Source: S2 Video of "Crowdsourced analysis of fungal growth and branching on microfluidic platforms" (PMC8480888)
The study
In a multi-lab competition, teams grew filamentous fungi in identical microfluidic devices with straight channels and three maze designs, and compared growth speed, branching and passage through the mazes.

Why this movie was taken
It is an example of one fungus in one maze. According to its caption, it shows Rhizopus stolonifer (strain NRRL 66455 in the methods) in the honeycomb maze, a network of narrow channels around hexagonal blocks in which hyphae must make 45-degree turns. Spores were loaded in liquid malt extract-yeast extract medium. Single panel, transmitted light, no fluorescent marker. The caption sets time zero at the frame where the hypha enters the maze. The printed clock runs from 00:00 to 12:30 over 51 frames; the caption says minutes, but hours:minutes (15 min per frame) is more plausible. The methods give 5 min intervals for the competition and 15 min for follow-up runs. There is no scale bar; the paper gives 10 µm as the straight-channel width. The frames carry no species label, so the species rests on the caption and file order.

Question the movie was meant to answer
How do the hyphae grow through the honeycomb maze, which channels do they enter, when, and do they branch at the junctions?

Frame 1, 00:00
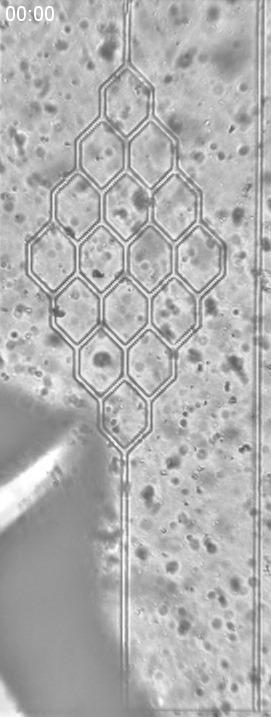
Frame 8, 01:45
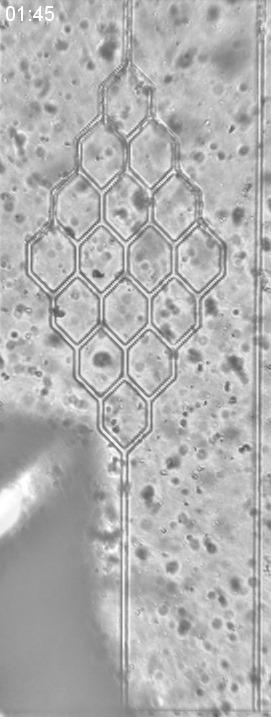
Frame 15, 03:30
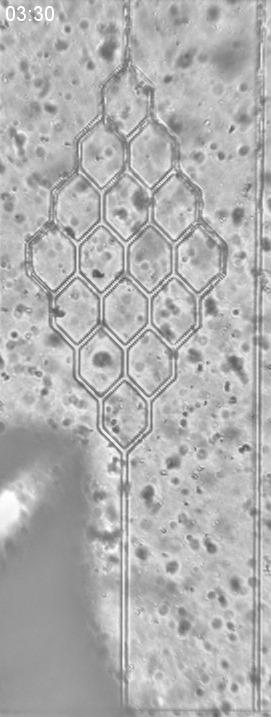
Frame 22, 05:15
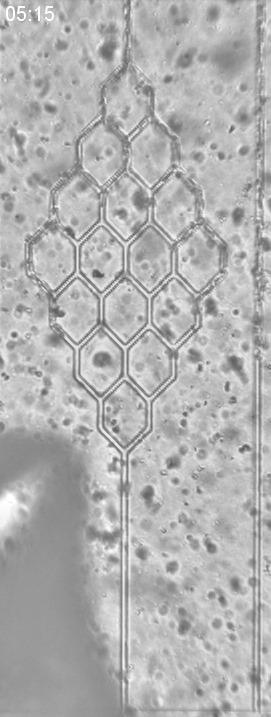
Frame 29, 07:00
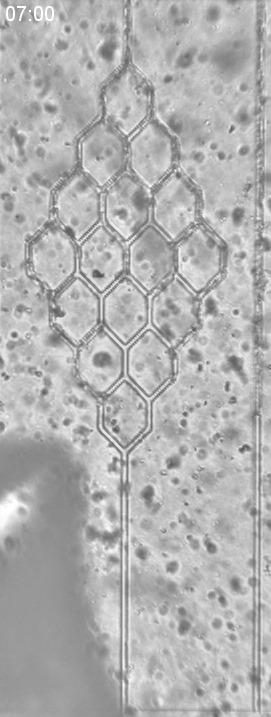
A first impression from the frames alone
Network-wide arrest of nearly two hours with near-simultaneous restart. Seen: tips at turns and on straight stretches stop between about 02:00 and 02:45. They hold position until about 04:30, then move again within roughly one interval. Inference: tips in such different surroundings are unlikely to meet local obstacles together, so the control probably lies upstream in the shared hypha (turgor, cytoplasmic supply, a transient plug or wound) or in the device. Known: sparsely septate hyphae share pressure and cytoplasm over long distances. The background mentions no such pause, and the restart is as coordinated as the stop.

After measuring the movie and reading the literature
A branched fungus pauses while its neighbour grows
In one maze recording, all five measured tips of a branched fungus stopped for about 1.75 hours and restarted within about half an hour, while a hypha in the next channel kept growing.

The cause of this pause is untested: the feeding mycelium is out of view, there is no marker, and it happened once, in 0 of 5 other movies.

The pause itself is real. Rhizopus first ran fast into the honeycomb along two flanks, an inner path and two side stubs. Difference maps then lose nearly all honeycomb tip signals after 11->12 and regain them at 19->20. New channel occupied falls from 45-70 px per frame to 0-12 px at frames 12-19, then returns to 44-146 px. All five measured tips stop and restart. The stop is staggered over frames 9-12; the restart takes about two intervals. No imaging fault was found. At 15 min per frame the full pause lasts about 1.75 h.

The first reader missed the best control. A hypha in the straight channel at the right edge grows through the whole pause, so the field as a whole was not halted. It speeds up about 1.2- to 2-fold depending on the tracker. S6 is the adjacent boomerang maze in the same recording. Its exit hypha slows about fivefold near the stop, without halting and without recovering at the restart.

The most likely reading, at about 45%, is a supply limit in the shared feeding hypha. It fits tips in different surroundings pausing and restarting together, and shaft flicker that rises before the restart. Several measurements count against it or weaken it. The feeder darkens during the pause, but so does the straight channel; feeder flicker hardly changes. Straight-channel flicker also rises near the restart. A shift of growth to the neighbour is weaker still: the straight hypha begins to slow before the restart, is slowest while maze growth is also declining, and later accelerates together with the maze exit. The main rival is a local fluid event: the device edge brightens at 17->18 and a faint disturbance crosses the boomerang maze at S2 17-19, just before the restart, though nothing similar marks the stop.

The paper's text and Figs 2, 3, 4, 6 and 7 do not report the pause; Fig 6A plots a straight-channel track that slows and resumes. Figs 1 and 5 were not opened. The nearest paper opened shows tips stopping after injury to subapical cells in Trichoderma. What remains new is a spontaneous, reversible pause of sibling tips in one network. The decisive test is to film the feeding mycelium with a cytoplasmic marker, and cut between neighbouring channels.

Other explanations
1. Local device or fluid event, ~25%. For: device-edge line steps 166.0 to 172.8 at 17->18 and a faint disturbance crosses the boomerang maze at S2 17-19, just before restart; a dark region recedes beside the honeycomb. Against: no comparable event at the stop; the hypha between both mazes keeps growing.
2. Transient plug or wound in the feeder, ~10%. For: joint restart. Against: no damage seen in the visible ~60 px of feeder; staggered stop. Not testable further.
3. Independent local stops or coincidence, ~12%. For: staggered stop, single event. Against: restart of 5 of 5 tips within about two intervals.
4. Global temperature, medium or light, ~7%. For: the boomerang exit hypha slows at about the same time. Against: the straight hypha in the same frames does not slow then. No temperature log was available.
5. Imaging artefact, <1%.

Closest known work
Nearest opened, PMC12069525 (passages): in Trichoderma reesei, wounding the second cell almost abolishes tip growth and wounding cells 4-6 slows it; tip-ward streaming correlates with extension. Same: tips depend on upstream supply. Left as new: a spontaneous, reversible pause of several sibling tips with a close restart, uninjured, in Rhizopus.
Seen as abstract openings only: PMC5519613 (A. niger tips after dissection); PMC10522335 (synchronised oscillation before fusion); PMC7481688, PMC11684722, PMC8092280 (hyphae in confinement); PMC10213032 (material redistribution in Podospora). A pause reported inside these texts is not excluded. PMC8480888 (source): opened.

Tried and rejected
Drift, focus and duplicate frames as cause: rejected. A field-wide stop: rejected by the growing straight hypha. Reader's 'restart as coordinated as the stop': rejected, the restart is tighter. Feeder darkening as evidence of refilling: dropped, since the straight channel darkens too. Simple reciprocal growth between channels: not sustained through the movie. Threshold tip tracks were jumpy; the left path beyond ~375 px crosses the dark region and was not used. S4 could not be registered to S2 (NCC 0.12).

